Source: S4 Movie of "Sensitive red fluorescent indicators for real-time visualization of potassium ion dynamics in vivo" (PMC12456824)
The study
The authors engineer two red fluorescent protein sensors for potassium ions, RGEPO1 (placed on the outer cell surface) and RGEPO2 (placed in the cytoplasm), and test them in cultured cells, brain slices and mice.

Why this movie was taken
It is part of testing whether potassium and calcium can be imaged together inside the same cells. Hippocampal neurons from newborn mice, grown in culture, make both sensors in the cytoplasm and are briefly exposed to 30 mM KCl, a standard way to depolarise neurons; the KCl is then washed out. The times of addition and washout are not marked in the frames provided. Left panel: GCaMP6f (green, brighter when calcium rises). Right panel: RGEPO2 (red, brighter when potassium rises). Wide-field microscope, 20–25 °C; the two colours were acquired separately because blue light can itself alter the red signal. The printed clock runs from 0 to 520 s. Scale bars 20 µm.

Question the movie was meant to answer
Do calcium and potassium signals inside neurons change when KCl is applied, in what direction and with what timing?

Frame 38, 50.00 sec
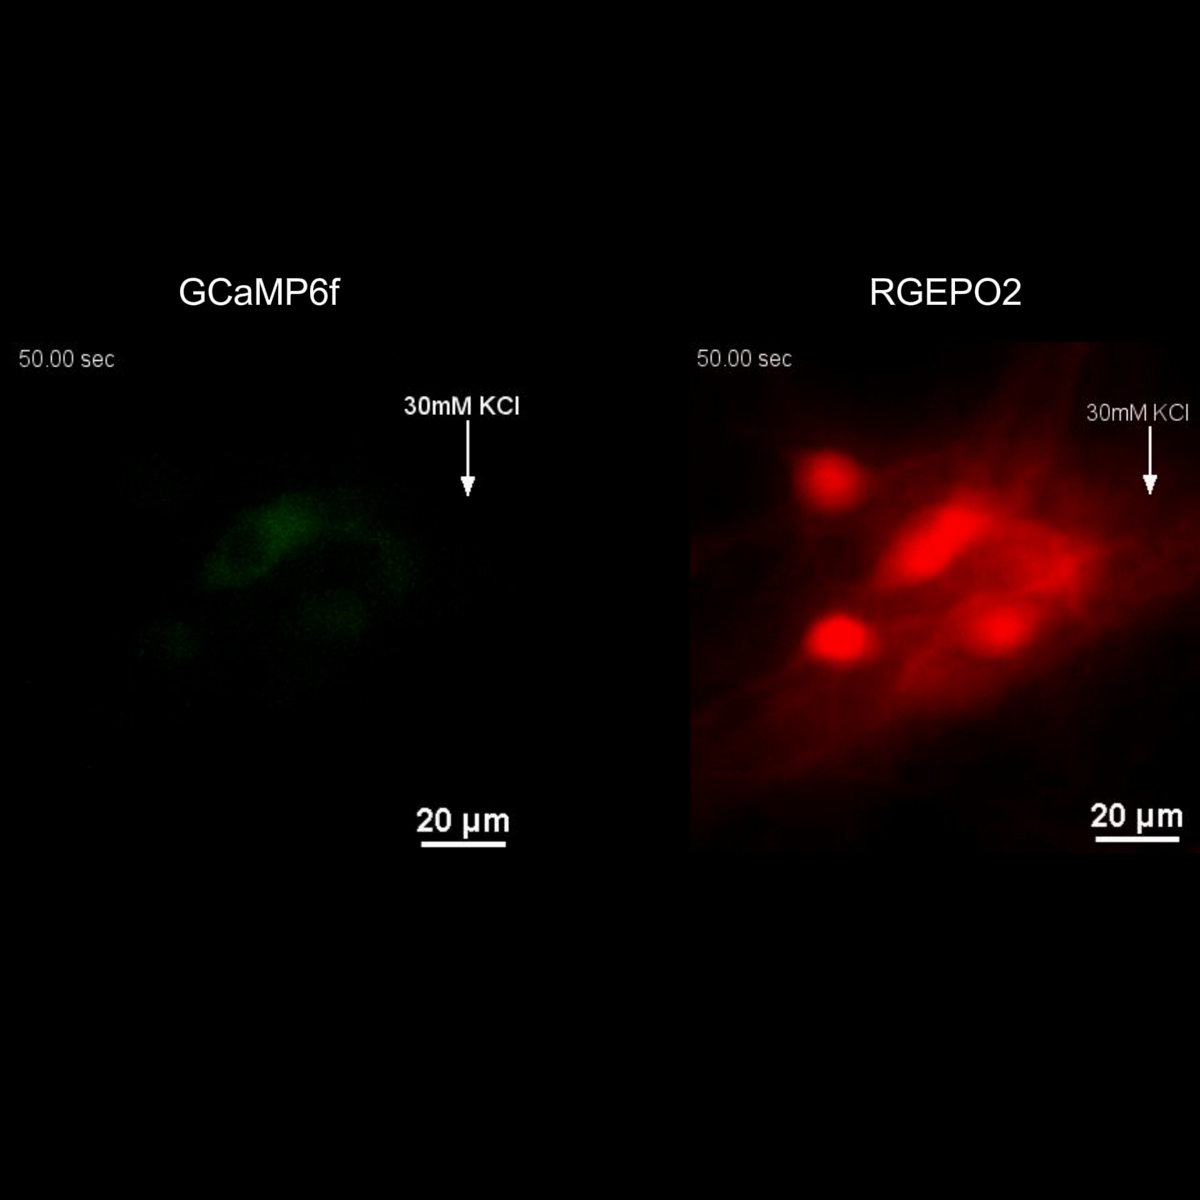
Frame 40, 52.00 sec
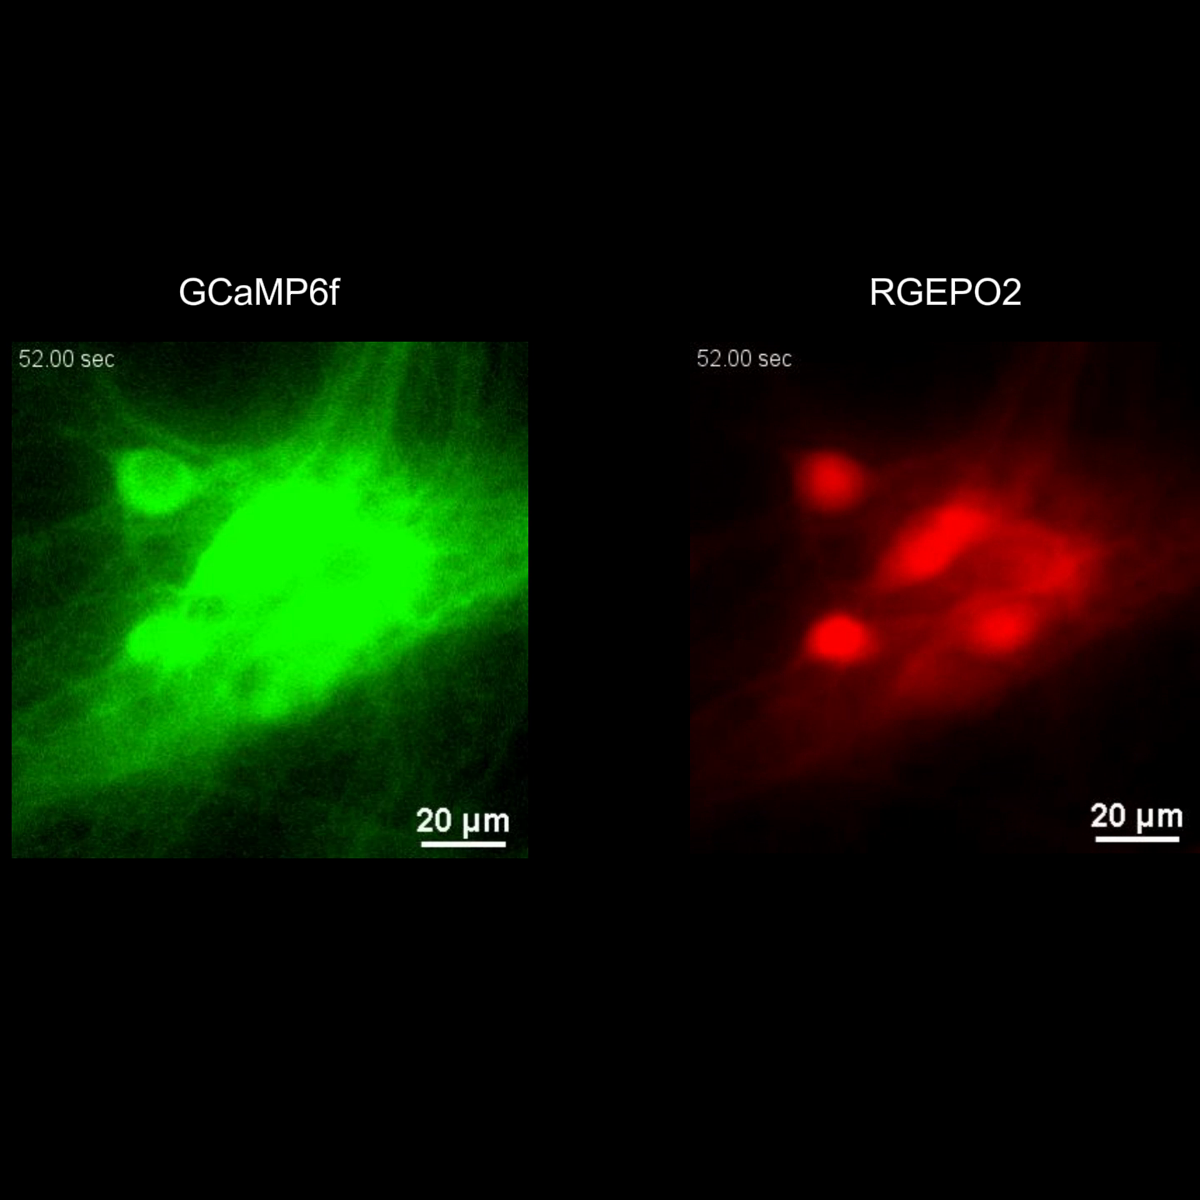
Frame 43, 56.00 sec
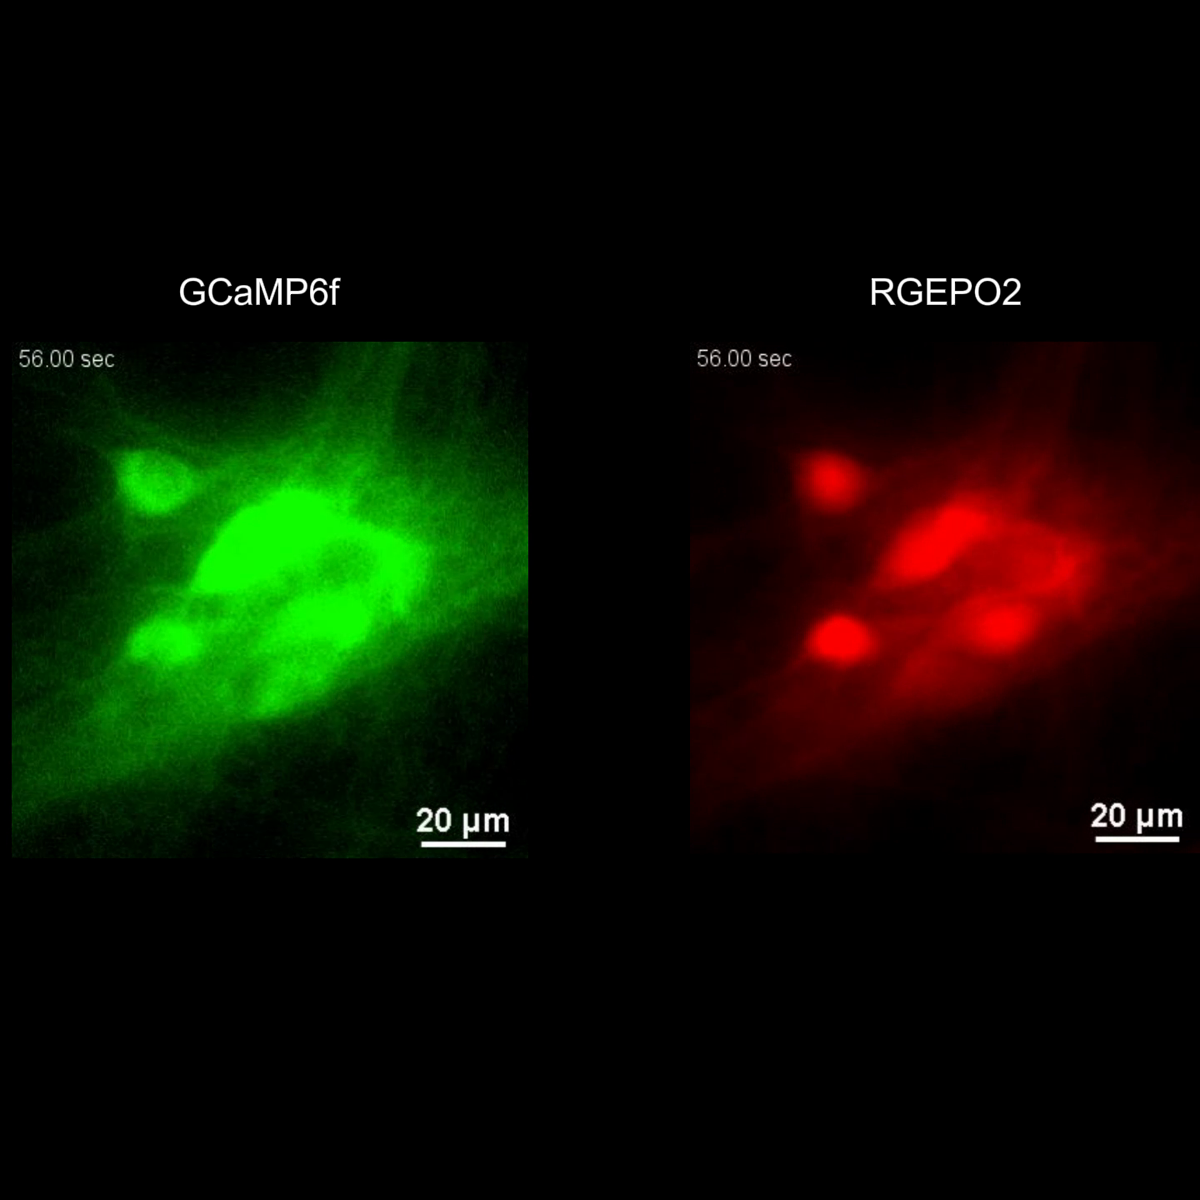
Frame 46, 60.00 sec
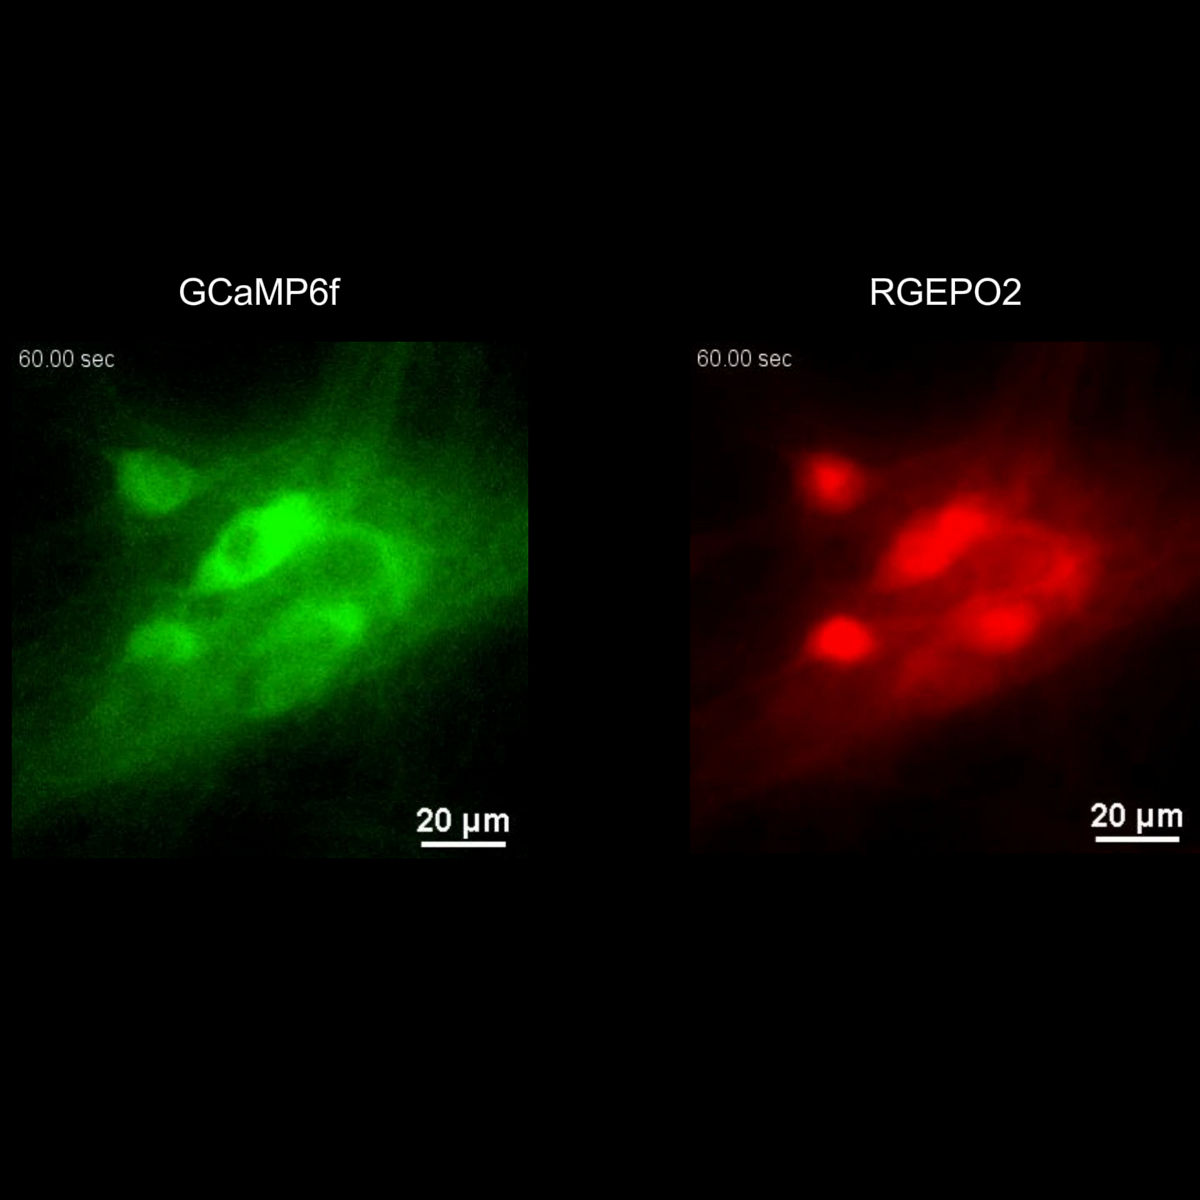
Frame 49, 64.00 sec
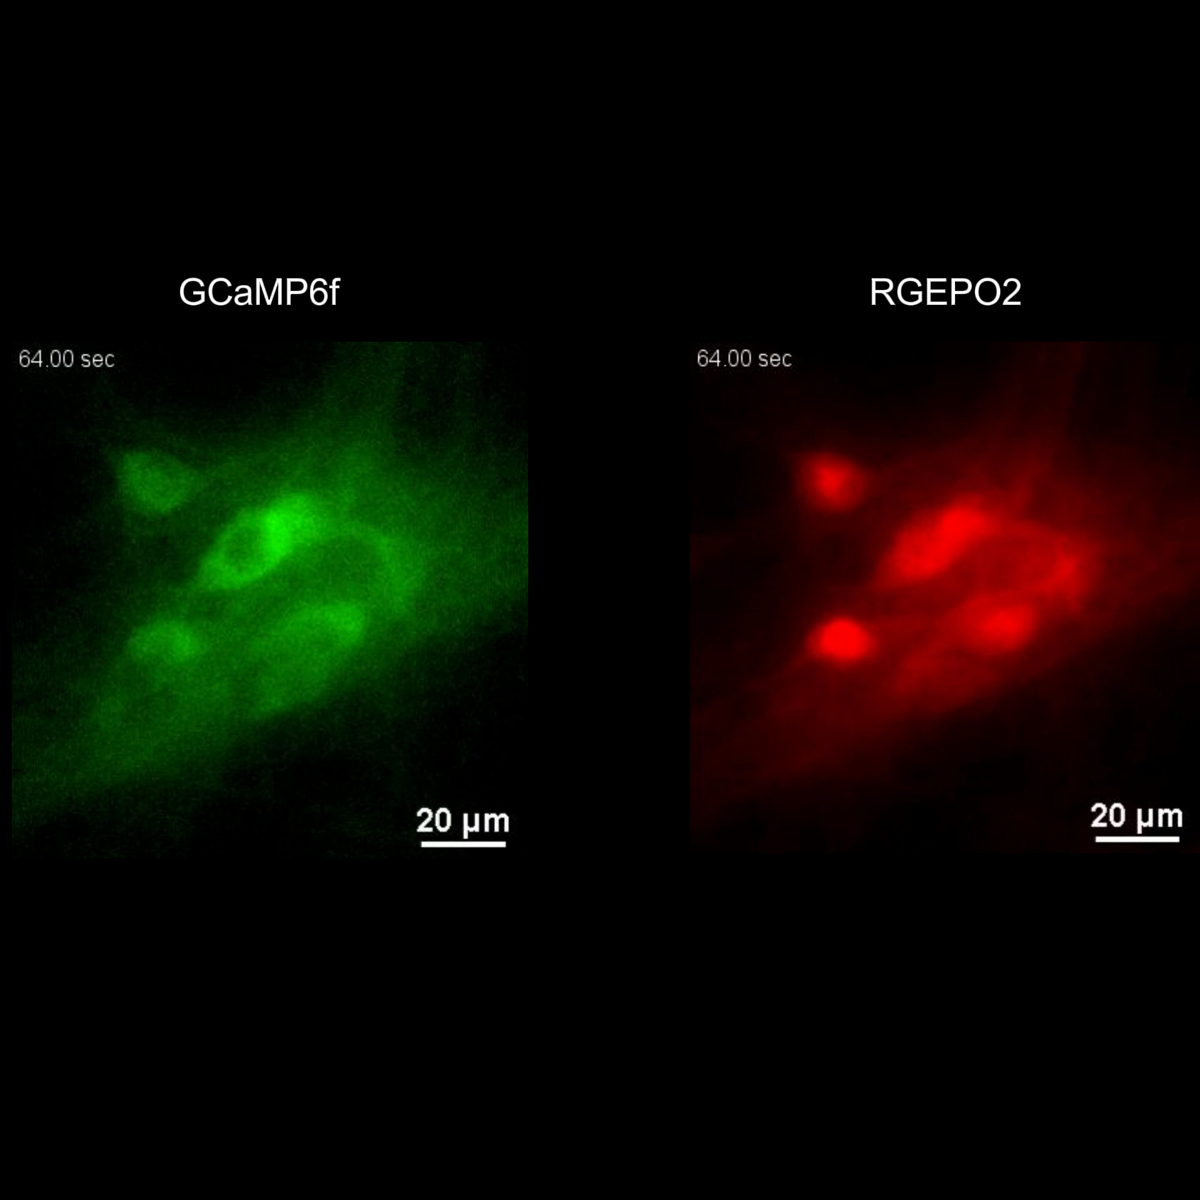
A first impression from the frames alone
The apparent calcium-to-potassium delay may not be a within-event delay, because disturbances are not shared between the two channels. Seen: RGEPO2 drops by about a tenth everywhere at 112 s and 134 s while GCaMP6f changes by about 2% or less. After 236 s, GCaMP6f swings by 10-20% in all cells together without matching RGEPO2 swings. The background says the colours were acquired separately. Inference: if this means separate KCl applications rather than alternating exposures, the shared clock would be an alignment. Solution arrival could then differ between runs, and the second run would use neurons already loaded once. The delay of over 30 s, which is the main timing result, would then be uncertain. Independent lamps could also explain the unshared flicker, so this is a question rather than a finding of error.

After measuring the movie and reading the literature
Calcium and potassium movies were probably recorded separately
The calcium and potassium panels flicker independently and the paper's Methods say the two colours were acquired independently, so their order to within several seconds should not be trusted, but in all five cells measured the potassium signal falls so slowly (half done about 80 s after calcium jumps) that such a mismatch could not explain it.

Neurons flooded with 30 mM KCl depolarise: calcium enters at once and potassium leaves more slowly. The question was whether the lag between panels might be an alignment of two recordings. The tests that would settle it (metadata, flow dye, interleaved frames, reversed order) cannot be run here.

The observation is right. RGEPO2 loses about a tenth of its light in 14 brief events. In the quiet window GCaMP6f stays within 0.5% at 7 of 7 dip time points. Later, once green is noisy, two dips (234 and 304 s) do coincide with green dips, but the mean over 11 is +0.4% (p=0.71). From 236 s GCaMP6f fluctuates together in 10 of 10 regions, by 4-20%, and RGEPO2 does not follow. Both patterns return in S3, 1 of 1 comparable movie opened.

The two disturbances differ in kind. The red dips are nearly uniform in 7 of 8 mapped events and touch the S3 background, so they are a light or exposure artefact. The match to pure gain is imperfect: late dips, and S3 background, fall more where the image is dim. The green flicker is not one gain: 4 of 4 level-matched pairs differ 1.5-3.4-fold. I infer synchronous calcium activity, about 70%; the cause is untested. A related study found such activity after zero-magnesium and called the KCl version untested. Unshared flicker is therefore not evidence for separate runs.

Better evidence is in the paper. Methods say 'acquired independently', Results 'sequentially', to avoid photoactivation. S11B photoactivation lasts many seconds, so alternating every 2 s would not help (inference). In 1 of 3 published cultures (S24D) RGEPO2 breaks about 6 s before calcium rises, hard to obtain in one depolarisation (by eye). In the other 2 the breaks coincide, which speaks against an offset there. I put separate recordings at about 70%. Whether one run used already-loaded neurons cannot be told.

The further step, that a delay of over 30 s becomes uncertain, holds only for seconds. Red changes in the same 52-s time point as green in 5 of 5 cells. That change is a field-wide rise and may be optical, but crescent-edged losses follow by 62-66 s. The main fall is half done about 80 s after the calcium jump in 5 of 5 cells. In S3 the onsets differ by one 3-s time point, yet peak times are 72 and 9 s. GINKO2 is similarly slow.

So: observation confirmed, interpretation partly supported. The independence is already in the Methods; only its consequence for timing is left undiscussed.

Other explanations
(a) Interleaved exposures in one KCl application with independent LED lines (about 30%). For: same-time-point onset at 52 s, 2 of 3 published cultures coincident, neuron B's motion roughly agreeing between panels up to about 165 s. Against: Methods wording, S11B, S24D, and different start-to-end displacement of neuron B (G 0.61,-1.38 px; R 2.08,-2.20 px). That test is weak: core-window displacements nearly agree (1.17,-1.82 vs 1.48,-2.07) and an injected 2 px shift came back as 1.48 plus a false 0.38.
(b) Different solution arrival makes most of the RGEPO2 delay (about 5-10%). Against: red changes at 52 s, with shape or focus change by 60-66 s; S3 onsets differ by one 3-s time point (24 vs 27 s). For: the 52-s red change is a field-wide rise, not a potassium fall, so it could be optical and does not itself prove arrival.
(c) Green flicker is lamp, shutter, focus or bubble (about 30%). Pure gain fails on 4 of 4 level-matched pairs; focus or bubble is not excluded.
(d) Slow K+ fall from sensor kinetics: the 8.11 s half-time (association at 150 mM) is too short alone; dissociation was not checked. Efflux, volume change and bleaching may add.
(e) Second run used already-loaded neurons: order is not stated and morphology did not settle it. Cannot tell.

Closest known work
Nearest: PMC12456824 (source, opened): states independent/sequential acquisition and photoactivation. Left over: it does not draw the timing caveat or discuss dips and flicker.
PMC11178854 (opened): lc-LysM GEPII; in culture Ca2+ and K+ were recorded in different experiments; strong stimulation needed for resolvable K+ falls, delayed under 4-aminopyridine. Same: visible Ca2+ activity without visible K+ change. Differs: no KCl pulse found in the passages read.
PMC8167095 (opened): nearest to the green flicker; synchronous Ca2+ transients in hippocampal cultures after transient zero-Mg2+; says the KCl equivalent 'remains to be investigated'. Differs: stimulus and time scale.
PMC9481166 (opened): GINKO2; high K+ lowers the neuronal signal in fly brain, with a pH caveat.
PMC3586699, PMC4846379 (not opened; search result only): red calcium indicators; leads on photoactivation.

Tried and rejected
Drift and shape tracking to decide one run or two: not decisive; panels agree until about 165 s then diverge, but sensors fill cells differently and patterns change. Injected-shift control passed in the large window (3 px gave 2.95) but failed partly in the neuron-B window (2 px gave 1.48).
Lamp gain as sole cause of green flicker: rejected on 4 of 4 level-matched pairs.
Lagged correlation between channels: nothing above about 0.23.
Failed first attempts: memory, timestamp detection, library argument.

